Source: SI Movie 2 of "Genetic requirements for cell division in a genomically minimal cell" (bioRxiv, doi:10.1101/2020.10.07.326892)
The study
The authors work with JCVI-syn3.0, a wall-less bacterium with a synthetic genome of only 473 genes, made by reducing JCVI-syn1.0 (nearly wild-type Mycoplasma mycoides subsp. capri). They film single cells growing and ask which genes affect cell shape and division.

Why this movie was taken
Static images cannot show how cells of this strain grow and change over time. JCVI-syn3.0 expressing mCherry was grown at 37 °C in SP4 medium in a microfluidic chemostat: a growth chamber about 3 µm deep, fed by diffusion from a flow channel and sheltered from shear flow, in which cells are free to diffuse. Top panel: phase contrast. Bottom panel: the same field, constitutive mCherry, a marker for cytoplasmic protein (shown in grey). The printed clock runs from 0.0 to 15.0 h; 31 frames, so about 0.5 h apart if evenly spaced. Scale bar 5 µm.

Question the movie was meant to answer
What do JCVI-syn3.0 cells look like as they grow without shear flow, and how, if at all, do their size, shape and number change over time?

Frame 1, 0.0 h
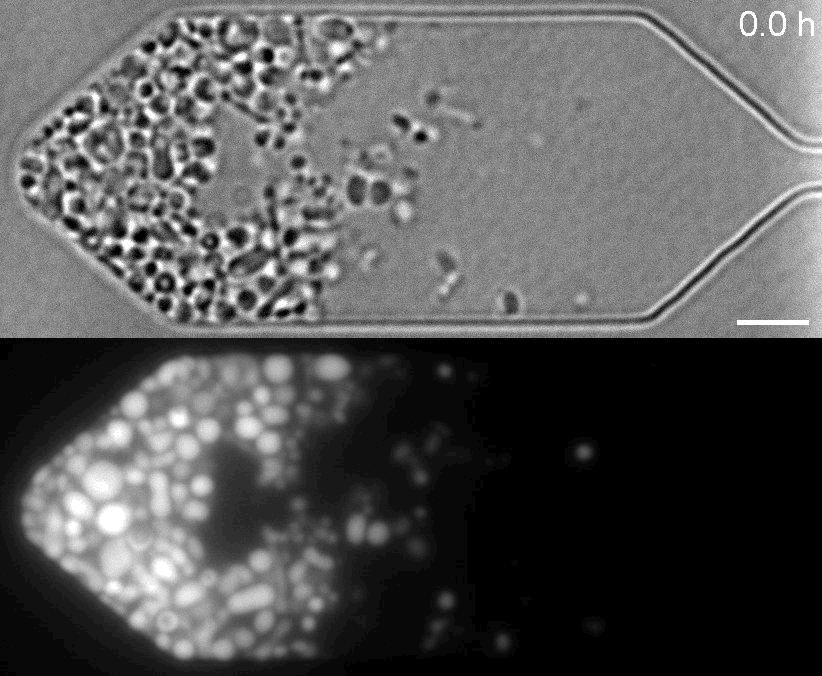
JCVI-syn3.0 is a bacterium reduced to 473 genes. With no cell wall, its shape depends on its membrane, internal pressure, whatever cytoskeletal proteins remain and contact with neighbours. Growth requires membrane and cytoplasm to expand together, and a regular cell size also requires division to keep pace. In this strain the reduction removed genes that normally help control shape and division, so the experiment asks what growth alone produces when no flow shears the cells. Nutrients arrive by diffusion through the narrow neck, and constitutive mCherry reports where cytoplasm is.

The population is already dense at the closed end and sparse toward the neck, with room left to grow. Cell size is strikingly uneven: spheres about 0.5–1 µm across sit beside round or oval cells of 2–3 µm, and a few are elongated. Because mCherry fills the large bodies, they are cytoplasm-containing cells rather than empty membrane vesicles. They are probably cells that grew without dividing on schedule, though fusion is possible and one frame cannot tell. Larger cells look brighter partly because they are thicker. One cell near the lower wall has a dim centre, perhaps an internal vacuole. The clearing within the mass lacks cytoplasmic signal and is probably medium, although a large mCherry-free vesicle cannot be excluded.

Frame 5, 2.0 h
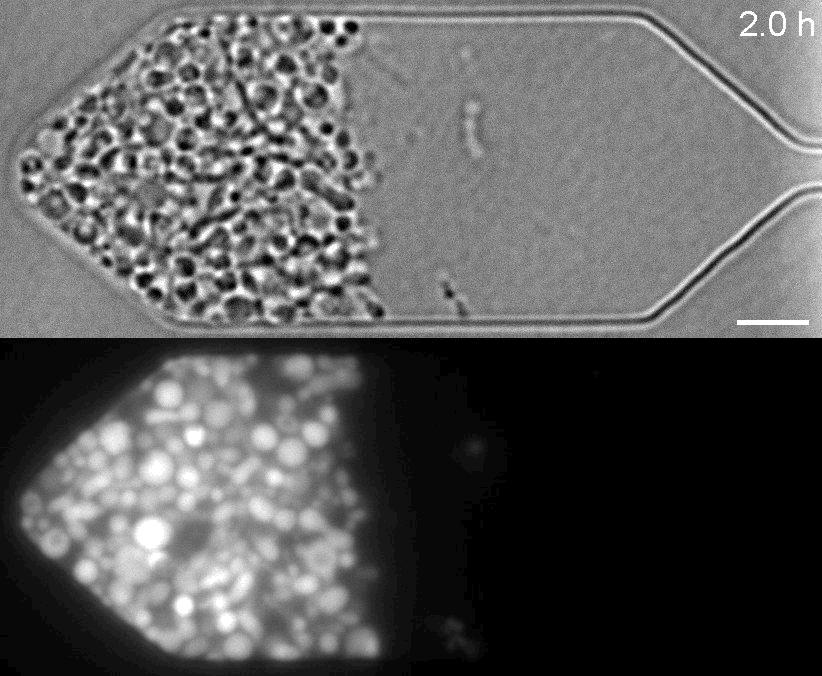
The population consolidates into a continuous pack, then expands slowly toward the neck. Cells fill the clearing by 0.5 h, which supports the reading that it was medium. That is probably too fast for growth alone in a strain that doubles over hours, so drifting cells most likely rearranged and packed in. From 0.5 to 2.0 h the dense front advances only about 2–3 µm, more consistent with growing biomass, though settling free cells could contribute.

Growth has not evened out cell size. What appears to be the same brightest sphere, just over 2 µm wide, stays near the closed end throughout without visibly dividing or clearly enlarging, so large cells can persist intact for hours. Small spheres still surround it, and curved filaments now thread the pack, probably cells that elongated without completing division. Beside the bright sphere, a faintly rimmed, dim body visible at 0.5–1.5 h may be an mCherry-poor vesicle. No division can be followed reliably in this crowd.

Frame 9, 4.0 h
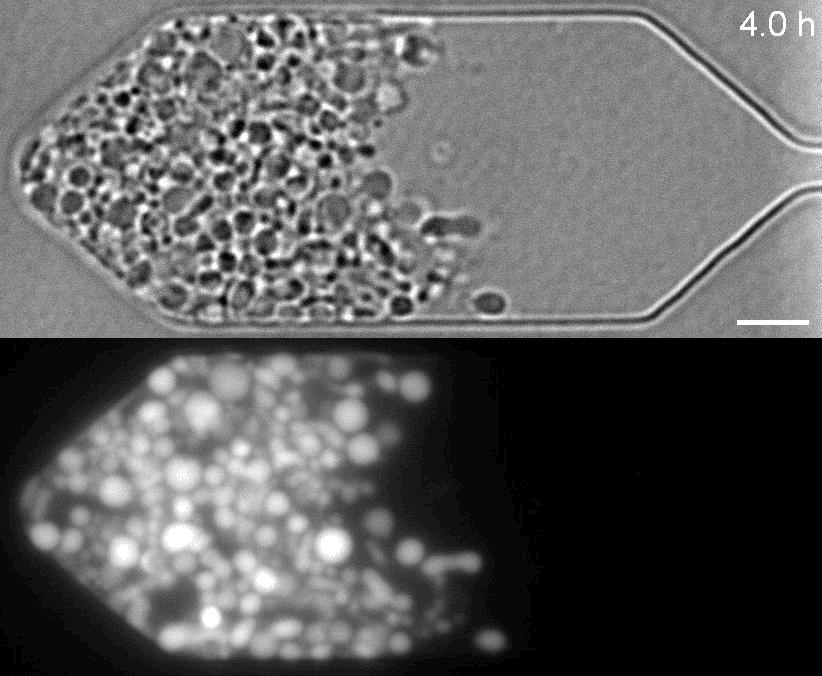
The population keeps gaining territory, but its edge becomes ragged rather than advancing evenly. Cells reach about 3–5 µm further along both side walls, while the middle of the front falls back 1–2 µm at 3.0 h, then refills and by 4.0 h lies slightly ahead of where it was. Growth cannot cause that retreat, so free cells are probably rearranging as biomass accumulates.

Size remains unregulated: spheres of roughly 2–3 µm still sit among submicrometre cells. A second very bright sphere is present from 3.0 h, appearing too quickly to have grown from a small cell; it probably moved into place or focus, though fusion cannot be excluded. The original bright sphere drifts slightly toward the neck and looks less round by 4.0 h, possibly because a neighbour overlaps it.

Internal compartments now look lasting. A cell near the closed end keeps a ring of mCherry around a dim centre through 2.5 and 3.0 h, and a body beside the bright sphere is a crescent of cytoplasm against a dim side from 3.0 to 4.0 h, so vacuoles probably persist for an hour or so. Another ring at the front at 3.5 h is gone by 4.0 h.

Also at the front, a two-lobed cell about 4 µm long persists from 3.5 to 4.0 h with mCherry spanning its narrower middle, unchanged in total signal, so the lobes have not visibly separated. Its division is slow or stalled.

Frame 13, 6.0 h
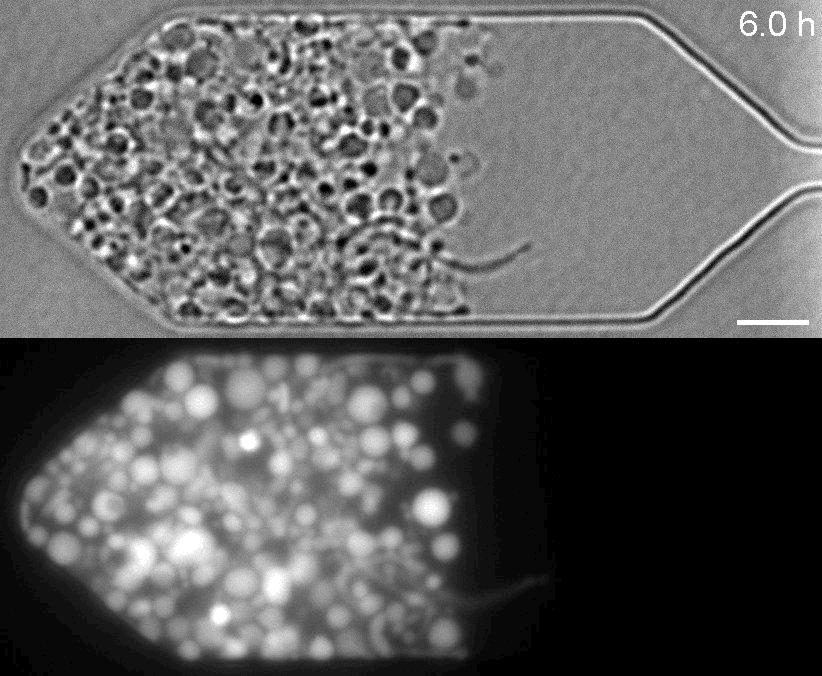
A two-lobed front cell has probably divided. The dumbbell still joined at 4.0 h gives way by 4.5 h to two separate, touching ovals about 2.2 and 1.8 µm long at nearly the same place. Together they hold about as much mCherry as the dumbbell did, split roughly 58 to 42, as expected if its cytoplasm was shared unequally. The cut itself fell between frames, and the pair is not recognisable at 5.0 h, so an exchange of cells remains possible.

The population keeps adding biomass: the middle of the front moves 4–5 µm toward the neck while the sides advance less. The brightest front sphere, about 2.5 µm wide, travels to the new edge undivided, probably through drift plus pushing from growth behind. The bright sphere deeper in the pack loses its outline: only a dimmer, irregular body is there at 4.5 h, and a bright lobed one at 5.0–6.0 h. It may have deformed, left focus or merged with a neighbour.

Filaments are clearer. One about 6 µm long with a swollen tip extends from the front at 5.0 h, and another reaches about 6 µm into open medium by 6.0 h. Their mCherry is faint, as expected for thin cells, and they probably elongated without septating. A ring-like cell at 5.5 h again suggests a vacuole. Two small, intensely bright spheres persist, so mCherry concentration probably differs between cells.

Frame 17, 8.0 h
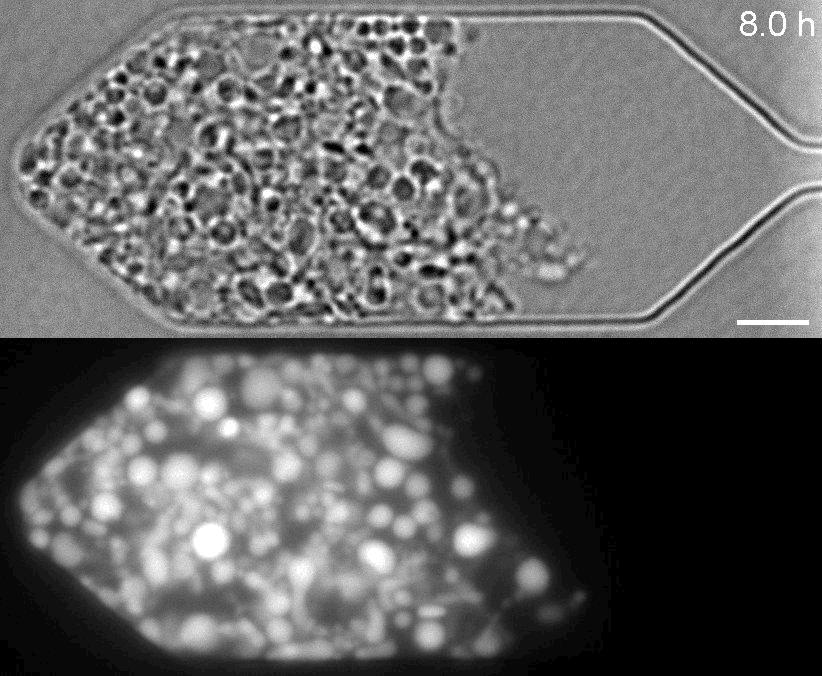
The population still gains biomass, advancing about 2 µm overall, but its edge becomes lopsided. By 8.0 h loose bodies and a filament form a tongue reaching up to about 8 µm past the earlier packed edge, while the dense, mCherry-rich pack behind them moves only 1–2 µm and the opposite side falls back 1–3 µm. So late and uneven a surge is mostly drift of loosely held cells, with little growth needed.

Filaments at the edge change direction between frames. Two reach into the medium at 6.5 h, both with a small swelling at the tip, and others lie along the front by 7.0–7.5 h. Such flexibility fits thin cells bounded only by membrane. At 7.5 h one carries several small beads at its free end, which may be cells budding off or a tube breaking into pearls, though no release was seen.

Large cells also deform without dividing. One sphere about 2.5 µm wide becomes egg-shaped by 7.0 h, teardrop-shaped at 7.5 h and oval by 8.0 h, probably squeezed or tethered by neighbours, although growth may contribute. The bright front sphere loses its roundness too, whereas a dim, 3 µm sphere barely changes. Deep in the pack the brightest sphere is round again from 6.5 h, so its lobed outline was temporary.

Small bodies in the tongue show little mCherry, but they are out of focus and moved between the paired images, so they cannot be called empty vesicles.

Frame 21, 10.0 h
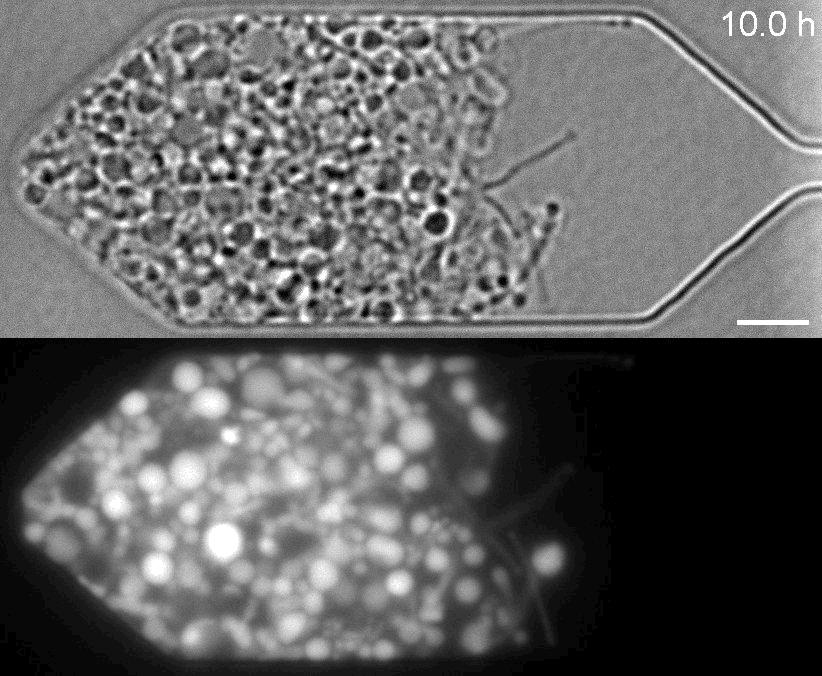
Large cells change shape without dividing. The oval cell behind the front stretches into a rod about 4 µm long by 8.5 h, then shortens and becomes a sphere about 2.4 µm wide by 10.0 h, beside the same bright neighbour throughout. Its roughly conserved projected volume suggests that cytoplasm is redistributed rather than lost. Without a wall, membrane tension probably rounds the cell once confinement or tethering eases. At the edge, a curved rod over 5 µm long at 9.0 h is replaced at 9.5 h by a sphere holding nearly the same amount of mCherry, so this is very probably the same relaxation. By 10.0 h that large sphere is gone from its place, where only smaller, blurred ovals lie, so its fate is unclear.

Filaments become prominent. One about 9 µm long, with a beaded, swollen tip, lies near a side wall from 9.0 to 10.0 h, so it is a lasting structure. Filaments swing between frames and carry little mCherry. The tongue withdraws by 8.5 h, so its surge was largely drift, while the opposite side of the front advances. Tiny bodies cluster near the front at 10.0 h, but their origin was not seen. The brightest sphere still persists undivided.

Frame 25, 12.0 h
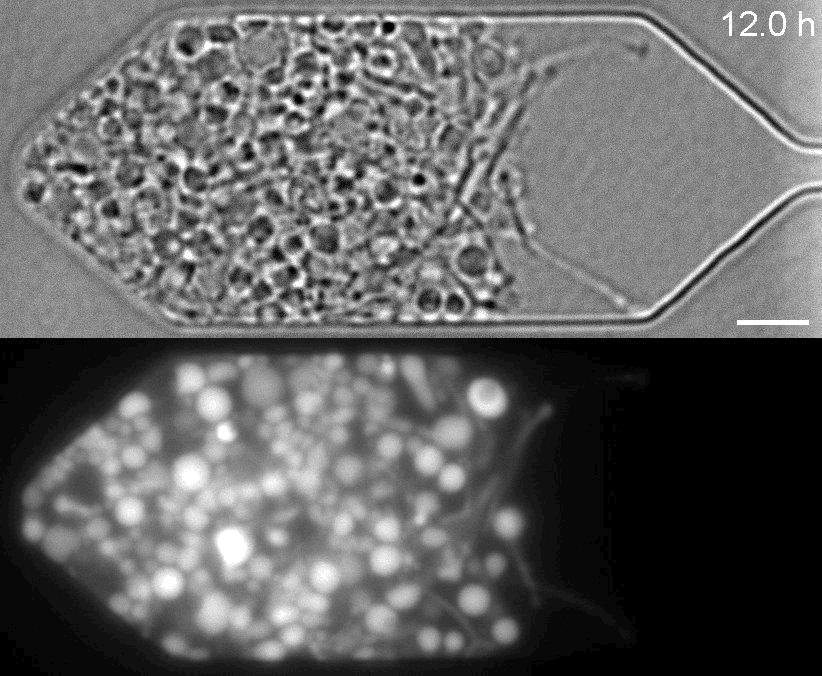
The population holds its territory while its front becomes a tangle of filaments. The packed edge gains about 1 µm or less over two hours and the occupied area about 3%, so growth may have slowed in this dense, diffusion-fed population, or new cells may be packing inward or drifting out of the neck; the frames cannot separate these.

A forked filament stands at the edge at 10.5 h, either branched or two crossing cells, and nearby a string of beads ends in a small sphere. By 12.0 h filaments 10 µm or more long reach into open medium, some lying side by side. One folds into a hairpin at 11.5 h, showing how easily wall-less cells bend. A sphere near the front seems to carry a thin tail at 11.0 and 12.0 h, perhaps one cell with most cytoplasm in its body, though overlap is possible.

Two cells at the front may have fused. At 10.5 h an oval and a sphere lie in contact; at 11.0 h one sphere about 2.7 µm wide is there, with a dim patch inside that lasts to 12.0 h. The oval alone holds only about 60% of the new sphere's mCherry, but the two together match it, which swelling of the oval would not explain. They may instead have been lobes of one constricted cell, or a different cell may have drifted in. The patch could be a vacuole made from membrane left over when two surfaces became one. The brightest sphere becomes slightly angular, probably from crowding, yet still has not divided.

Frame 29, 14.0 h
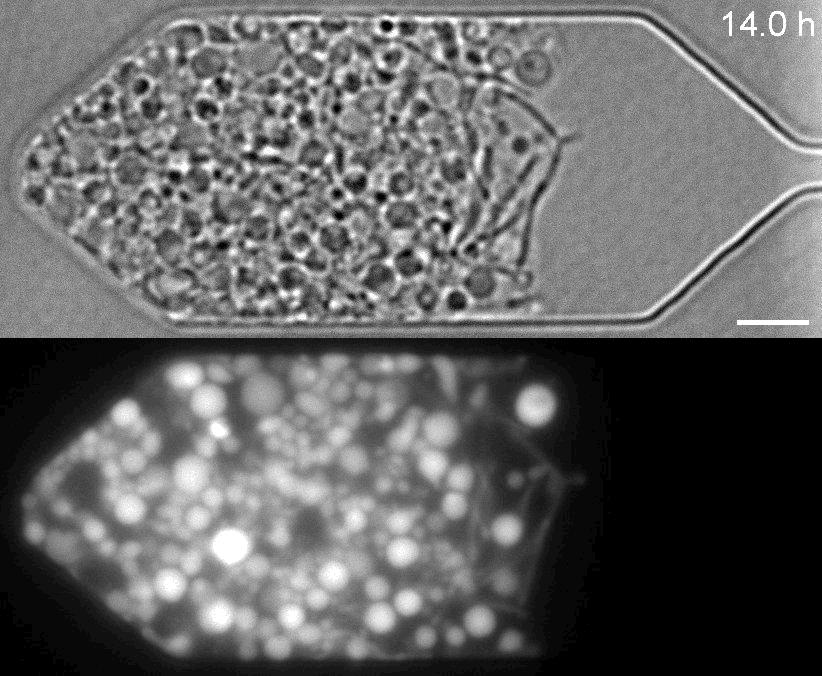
Large wall-less cytoplasm at the front switches form repeatedly. The patched sphere gives way to a bent rod about 6 µm long at 12.5 h, then two adjoining ovals with a dim gap at 13.0 h, and a sphere about 2.8 µm wide again by 13.5–14.0 h. The spheres before and after hold almost the same mCherry, and the two ovals together match to within about a quarter, so this is probably one pool of cytoplasm. Either a deep constriction reversed, or two cells separated and re-fused; exchange of neighbours cannot be excluded. The dim patch returns on rounding at 13.5 h. A sphere needs less membrane than a rod, so surplus membrane may fold inward as a vacuole; this is a guess, but it weakens swelling as the explanation.

One filament is probably truly branched. It shows the same three-way junction at 12.5, 13.0, 13.5 and 14.0 h, in phase and mCherry alike, with one arm only 1–1.5 µm long and two arms of several micrometres. The arms arch, straighten and swing as the whole moves micrometres, yet the junction stays, which two filaments merely touching would be unlikely to do. Continuous mCherry through it suggests one shared cytoplasm. One long arm seems to end in a bulb at 13.5 h, in phase only.

The packed edge barely advances, and the brightest sphere rounds up again, undivided.

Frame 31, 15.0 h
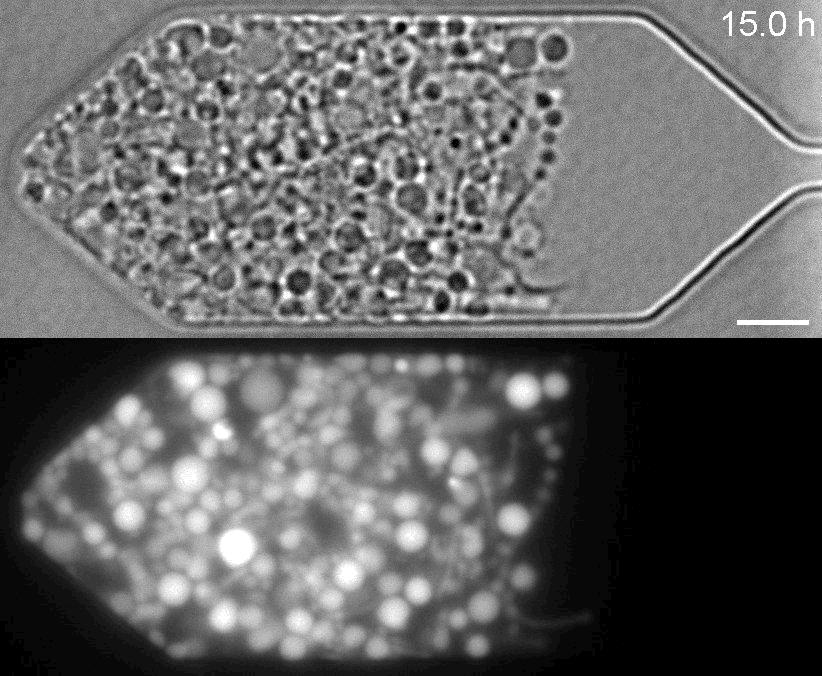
The large wall-less cell at the front again appears as two bodies. By 14.5 h the sphere is smaller, about 2.4 µm wide, and beside it lies a new sphere of about 1.7 µm. Both are still in contact at 15.0 h, and together they hold about as much mCherry as the single sphere did, in a ratio near 70 to 30. This may be an unequal division, but the dim gap is no deeper than the one at 13.0 h, which was followed by a single sphere, so it may not be final. The split itself was not captured, and a drifting neighbour remains possible.

Filaments at the edge change too. The three-armed filament is no longer recognisable at 14.5 h, when an arc of small mCherry-containing bodies lies near where it was. By 15.0 h about five such beads, each under 1 µm wide, are strung along the front, seemingly continuous with a smooth filament. A filament may be pearling, as membrane tension can drive in unsupported membrane tubes; in wall-less Listeria, pearling of membrane strands can yield daughter vesicles [PMC5123018]. Incompletely separated cells are the alternative. This could make the small spheres, but no bead was seen released. Just behind, a sphere appears to stretch into a rod.

The front barely moves and the brightest sphere stays undivided. Over 15 h the occupied area has nearly doubled while cell size and shape remained poorly controlled.

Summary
JCVI-syn3.0 has no wall and also lacks FtsZ and SepF, which were among the 19 genes put back to make the regular, spherical JCVI-syn3A [PMC6609329]. Membrane mechanics, growth and crowding must therefore do much of the shaping. At 0.0 h a dense, size-mixed population sits at the closed end. Cells fill its internal clearing by 0.5 h, mainly by rearranging. Biomass then accumulates toward the neck. The packed edge advances roughly 12–16 µm overall, mostly before about 10 h, although drift makes it retreat or surge, as with the loose tongue at 8.0 h. The occupied area grows only about 1.9-fold in 15 h, far less than the 2–3 h doubling time reported for this strain [PMC6609329] would give, so cells grow slowly here, pack more tightly or leave through the neck.

Cell size never evens out: submicrometre spheres persist beside 2–3 µm spheres. Flexible filaments are in the pack by 1.0 h and reach 10 µm or more by 12.0 h, probably through elongation without completed division. A two-lobed cell probably divides between 4.0 and 4.5 h. Large cells stretch into rods and round up again (8–10 h), and one front mass of cytoplasm alternates between one and two bodies (10.5–15.0 h). One filament keeps a three-way junction from 12.5 to 14.0 h. Beads line the front at 15.0 h, while the brightest sphere deep in the pack remains undivided.

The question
Largely answered for shape, partly for number. Without shear flow, cells are extremely pleomorphic: small and large spheres, ovals, lobed cells, flexible and apparently branched filaments and beaded chains coexist. mCherry shows that most large spheres and filaments contain cytoplasm, some with dim compartments. Size variation is clear from 0.0 h and persists at 15.0 h. The occupied area grows 1.7-fold by 8.0 h and then slows, so biomass and probably cell number increase. Crowding, drift and half-hour sampling prevent counting, lineage tracking or measuring division rate, and no division was caught in the act. In the study's matching movie of JCVI-syn1.0, cells stay small and largely separate in the same kind of chamber, so the large cells and filaments are not simply made by confinement.

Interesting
Division and its apparent reversal (4.0–4.5 h and 10.5–15.0 h): a dumbbell is replaced by two cells with the same total mCherry, and a front mass appears as two bodies, one sphere, a rod, two bodies, one sphere and two bodies again with similar totals. Separation may thus be incomplete, or cells may fuse. A dim patch appears in the single sphere at 11.0–12.0 h and returns at 13.5 h, perhaps surplus membrane folded inward. Confidence is moderate for the first division, low to moderate for reversal, because identities between frames are inferred. Frames every few seconds with a membrane dye, and photobleaching one body to test for shared cytoplasm, would decide.

Branched and beaded filaments (12.5–15.0 h): a stable junction that moves as a unit points to a real branch; mCherry-containing beads seem continuous with a smooth filament soon after. Tension-driven pearling could make small cells without regulated septation, as proposed for wall-less Listeria [PMC5123018], but stalled division or aligned separate cells are possible. Confidence is moderate for the branch, low to moderate for pearling. Imaging isolated filaments rapidly and changing osmolarity would help.

Bright and dim large cells: a dim sphere about 3 µm wide near a side wall persists from 6.0 to 15.0 h with little size change, and the brightest sphere from 6.5 h; before that the latter lost its outline at 4.5–6.0 h, so its identity back to 0.0 h is only probable. They may have stopped growing and differ in protein concentration, perhaps through leakage or unequal expression. Confidence is moderate for persistence, low for cause. Single-cell mass measurements, permeability dyes and mCherry photobleaching recovery could test this.

